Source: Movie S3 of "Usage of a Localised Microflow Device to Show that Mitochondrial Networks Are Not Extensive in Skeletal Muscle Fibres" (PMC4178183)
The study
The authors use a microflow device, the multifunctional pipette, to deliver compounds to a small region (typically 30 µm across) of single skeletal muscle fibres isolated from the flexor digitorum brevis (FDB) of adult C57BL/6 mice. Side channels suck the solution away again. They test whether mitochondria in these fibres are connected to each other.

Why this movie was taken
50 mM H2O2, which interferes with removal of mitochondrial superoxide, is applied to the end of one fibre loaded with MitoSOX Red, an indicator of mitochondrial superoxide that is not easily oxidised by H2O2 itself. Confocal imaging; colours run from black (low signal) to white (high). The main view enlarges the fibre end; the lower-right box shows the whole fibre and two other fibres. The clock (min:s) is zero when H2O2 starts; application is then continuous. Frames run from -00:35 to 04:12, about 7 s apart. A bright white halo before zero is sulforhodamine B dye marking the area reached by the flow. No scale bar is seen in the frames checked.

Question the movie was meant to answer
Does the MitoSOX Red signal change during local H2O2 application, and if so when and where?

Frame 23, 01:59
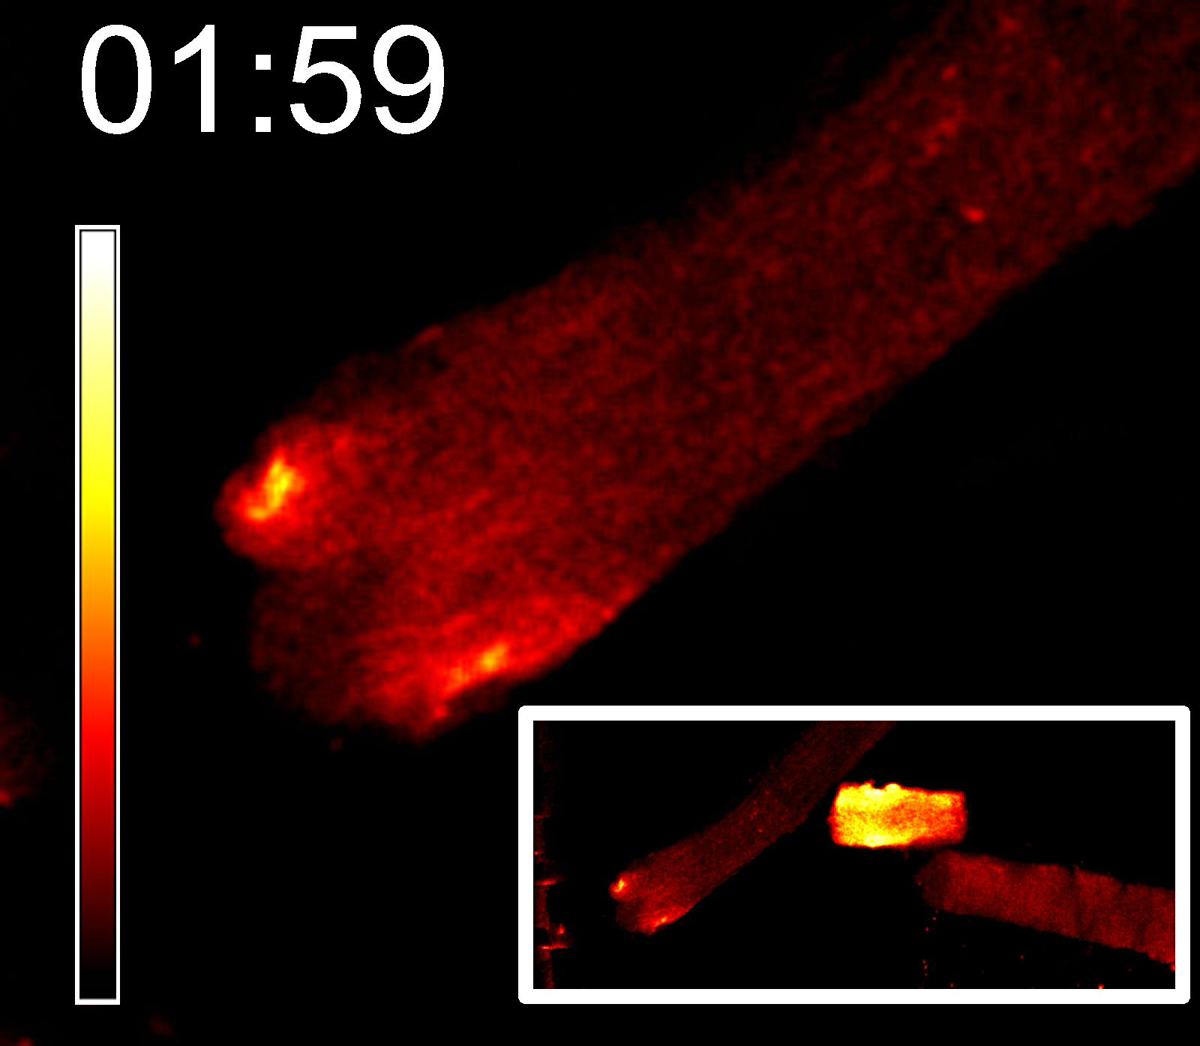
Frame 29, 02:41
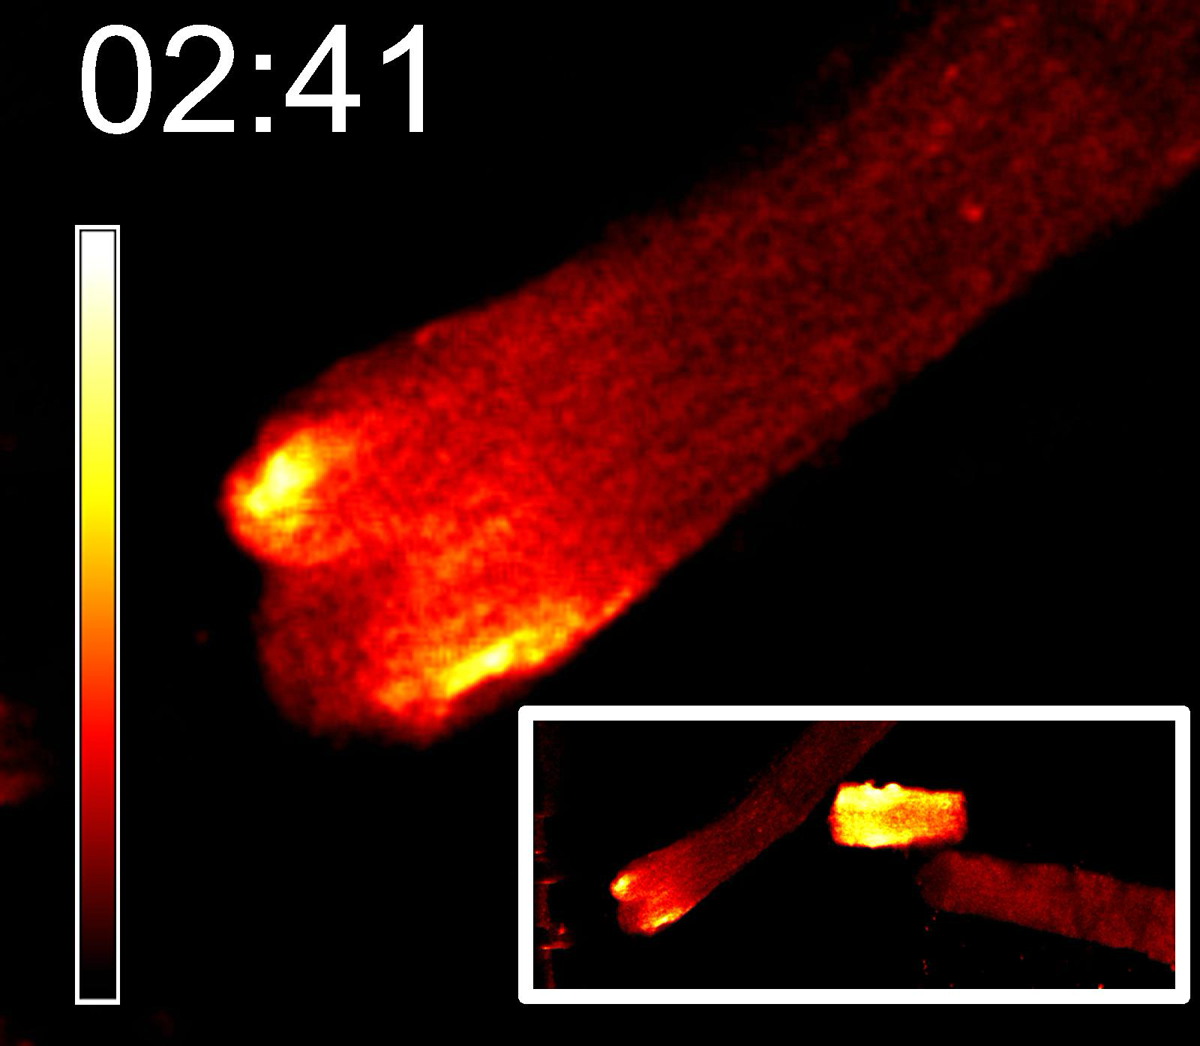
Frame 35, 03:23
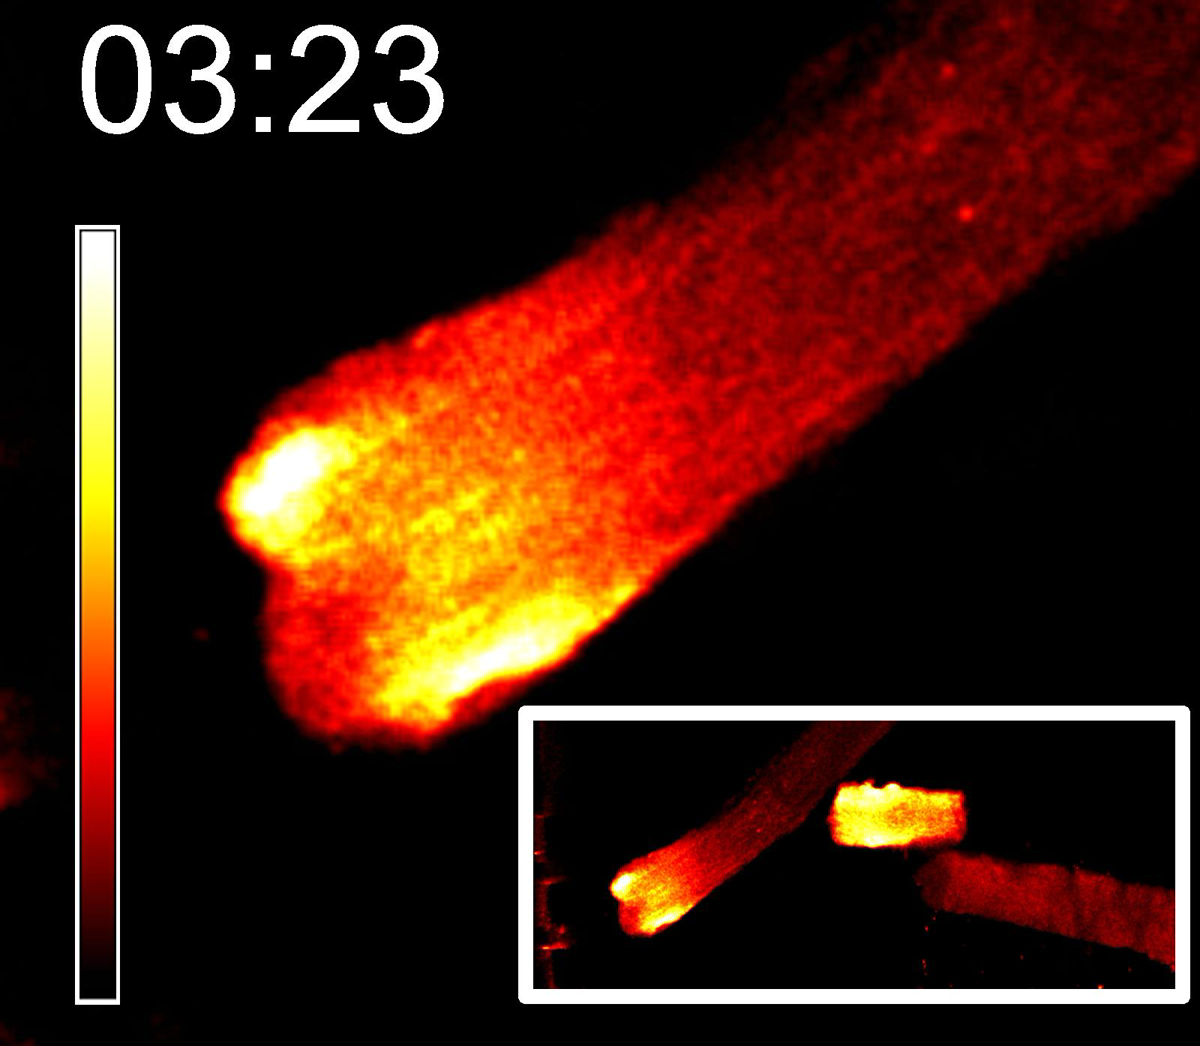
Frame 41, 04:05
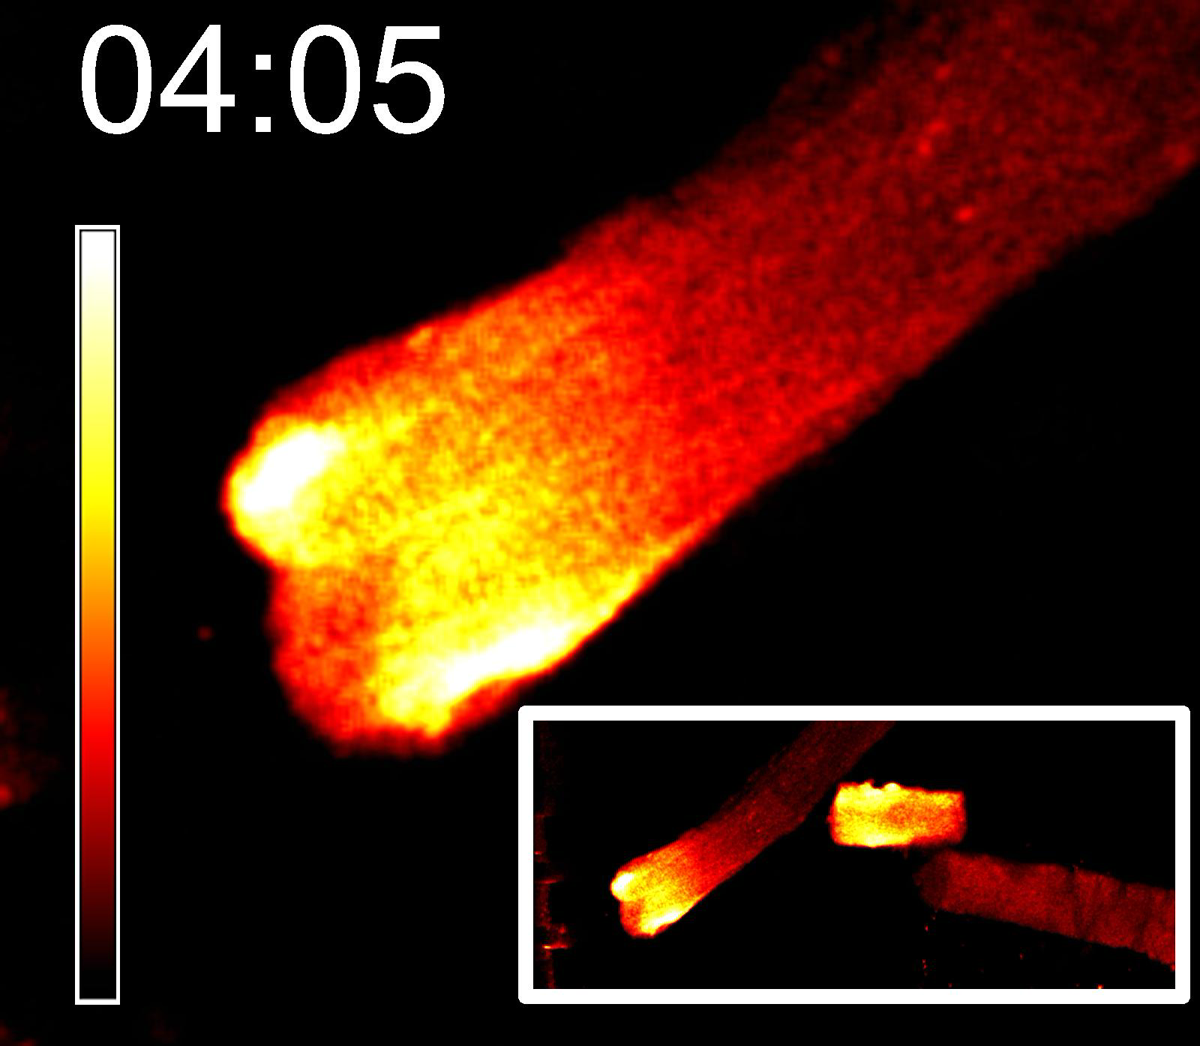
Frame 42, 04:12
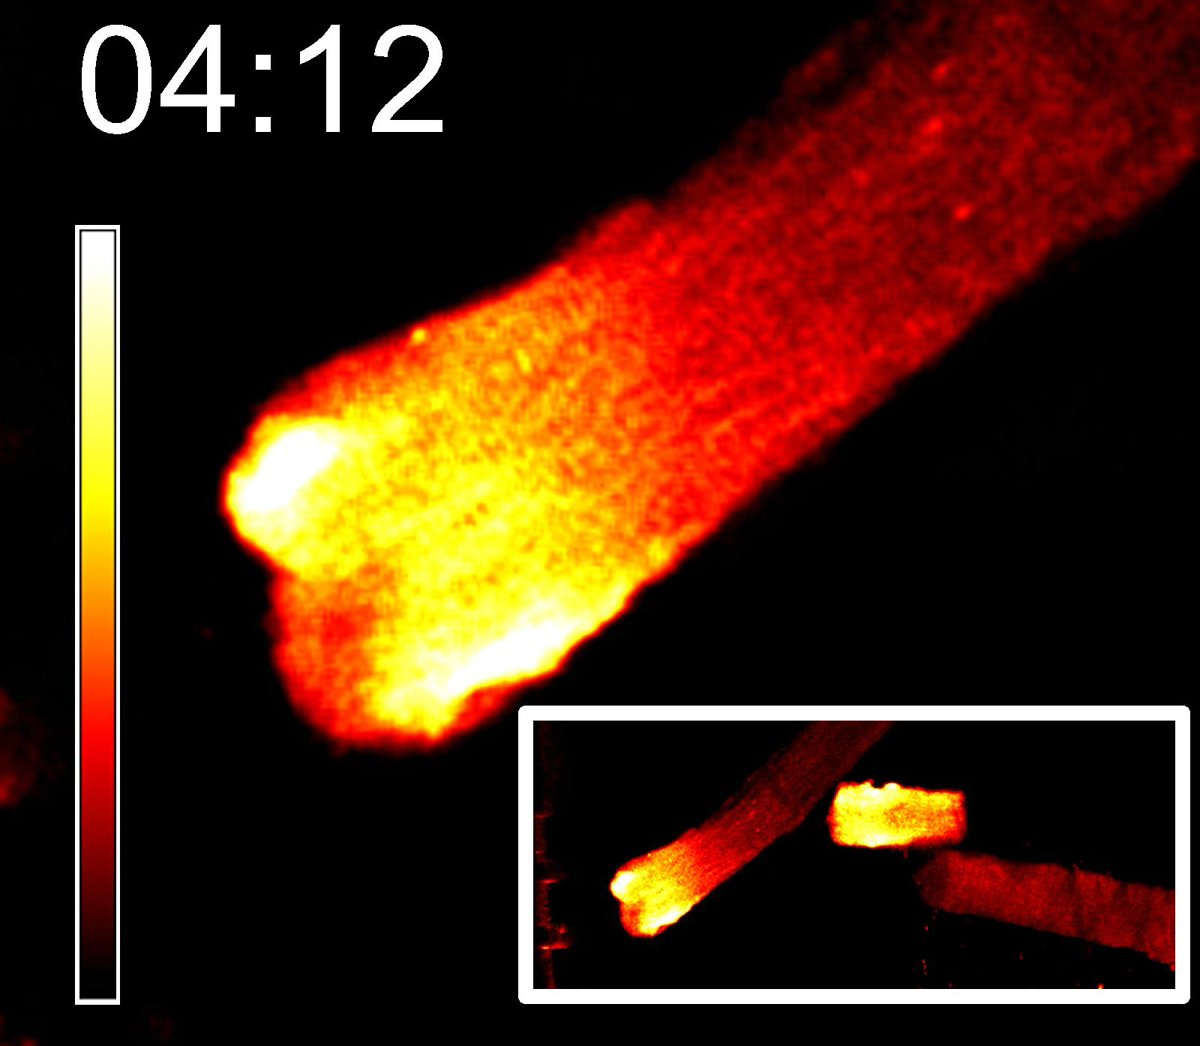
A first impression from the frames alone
The steep fall-off in oxidation stays nearly in place while its height rises several-fold. Seen: from about 02:06 a knee separates the bright end from the dimmer shaft, and it remains near the same place to 04:12 although the core keeps brightening; a weaker tail continues beyond it. The notes favour diffusion. Free diffusion from the tip should keep widening the profile, whereas a profile mainly scaled in height suggests a position set by something fixed. Inference: candidates are the capture edge of the side channels, a steady balance of inward diffusion against membrane loss and consumption, or a limit in mitochondrial connectivity. Accumulation of oxidised probe over a steady H2O2 profile would look the same. Saturation and focus limit the reading.

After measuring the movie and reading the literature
The oxidised zone does widen as it brightens
In one muscle fibre given hydrogen peroxide at its end, the glow of an oxidation-sensitive dye mostly grows in brightness around a nearly fixed steepest point, but the glowing zone also spreads along the fibre, as expected for a chemical that diffuses in and is lost on the way.

The first reader saw a knee in the MitoSOX profile that stayed in place while the fibre end brightened, and suspected that something fixed sets it. No movie moves the pipette, changes suction or repeats the H2O2 experiment, so cause is untested and everything here concerns one fibre.

Half of the observation holds. The colour scale is linear. After registering the fibre and correcting lamp flicker from the untreated fibres, the central band, which is unclipped, rises about four-fold between 126 and 245 s. Its steepest point moves only from 50.5 to 56.9 µm; the lower edge from 41 to 44; the upper edge is ill-defined. A single shape growing in height carries most of the signal. That is what the eye catches.

But the profile also widens. The half-height point moves outward by 14 to 19 µm in all three bands, at 8.9-11.2 µm per minute; a scale-only simulation of the central band stays within 1.5. With height left free in every frame, a lengthening tail fits better than a fixed one in all three bands. Absolute rates show it without normalising: at 80-120 µm the rise speeds up, about two-fold at 100 µm in the centre, while at 30 µm it slows. This excludes a simple build-up of product over a steady peroxide gradient as the whole story. Slowing near the tip probably adds to the apparent widening.

A nearly fixed steepest point and a lengthening foot can occur together when a substance diffuses from a bathed zone. That is inference. My diffusion fit does not prove it: a fixed exponential gradient rising in height fits about as well, and a distance-dependent delay slightly better. Half-height was also flat in the earliest frames in two bands. The apparent spread is much slower than free H2O2, so loss or exhaustion of scavengers is implied but not seen. A focus change at the tip is possible.

The FCCP movies are no control for this. Their borders stay put mainly after FCCP had been withdrawn.

The source paper, whose Fig. 5 is the only figure of this experiment, plots three sites and no profile, but already says that the rise is local and that H2O2 can diffuse in the myoplasm beyond the flow zone. Published models describe H2O2 gradients limited by consumption. At the paper's far site the movie shows about 1.8- to 2-fold where Fig. 5F shows little; the six-fibre mean is 1.57. The display may have been processed.

Conclusion: in this fibre, an ordinary widening gradient, with no evidence for a fixed barrier.

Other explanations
1) Position set only by the flow's capture edge: about 8%. For: nearly fixed steepest point in 2 of 3 bands. Against: widening; dye edge short of the knee. It may help set the source edge.
2) Limit in mitochondrial connectivity: under 3%. Against: no sharp border; the zone widens.
3) Steady H2O2 profile with accumulating product: about 7%. For: the fixed exponential fit is nearly as good as diffusion. Against: it predicts constant rate ratios; near rates fall while rates at 80-120 µm rise.
4) Steady profile plus slowing at the bright end (probe depletion or saturation): about 10%. For: the rate at 30 µm falls by about a third to a half. Against as sole cause: distant rates rise. It probably exaggerates the normalised widening.
5) Advancing exhaustion of peroxide scavengers: about 12%, may act with diffusion. For: lag of about 90 s and slow spread; an exponential gradient with distance-dependent delay has the lowest rmse of the parametric fits in a check (3.56, 6 parameters). Against: no sharp front; later threshold times also follow from smaller amplitude.
6) Display, drift or clipping: under 5%. Shifts at most about 14 px (2.4 µm), corrected; central band unclipped. Colour change from red to yellow can make a soft slope look like a knee (inference). Focus change cannot be excluded: a lower lobe of the tip comes into view from about 01:45.

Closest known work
Nearest: PMC4178183, the source (opened). Same fibre; it states the local rise and myoplasmic diffusion. Left over here: the measured widening of the profile in that one fibre, a quantification and not a new phenomenon.
PMC10829873 (opened): reaction-diffusion model; H2O2 gradients set by peroxiredoxin consumption become shallower and collapse when supply exceeds capacity. Same idea of diffusion against loss; differs in being theory, at low H2O2 and micrometre scales.
PMC3533182 (opened): model of H2O2 spread in plant cytosol, D about 1000 µm²/s; different system and scale.
PMC4653655 (opened): HyPer-Tau in HeLa cells with H2O2 delivered from one side; response follows delivery; no confined flow, no muscle.
PMC5339411 (not opened; abstract): gradient lengths of tenths of a micrometre at signalling supply rates.

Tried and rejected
My first statement that the diffusion model beats a fixed shape: withdrawn as general, since a fixed exponential does as well. That the rate at 103 µm triples: corrected to about two-fold in the centre from regression. FCCP as a control for a stationary border during application: weak, because FCCP ended at about 120 s. In S1 the front still advanced from 35 to 42 µm between 63 and 105 s and stayed at 40.6-43.5 µm to 231 s, largely after washout; in S2 it moved from pixel 398 to 418 between 70 and 112 s, then 427 back to 408. Vertical stitching or flow boundary: no consistent column. Knee by second derivative and 4-SD onset times: too erratic.

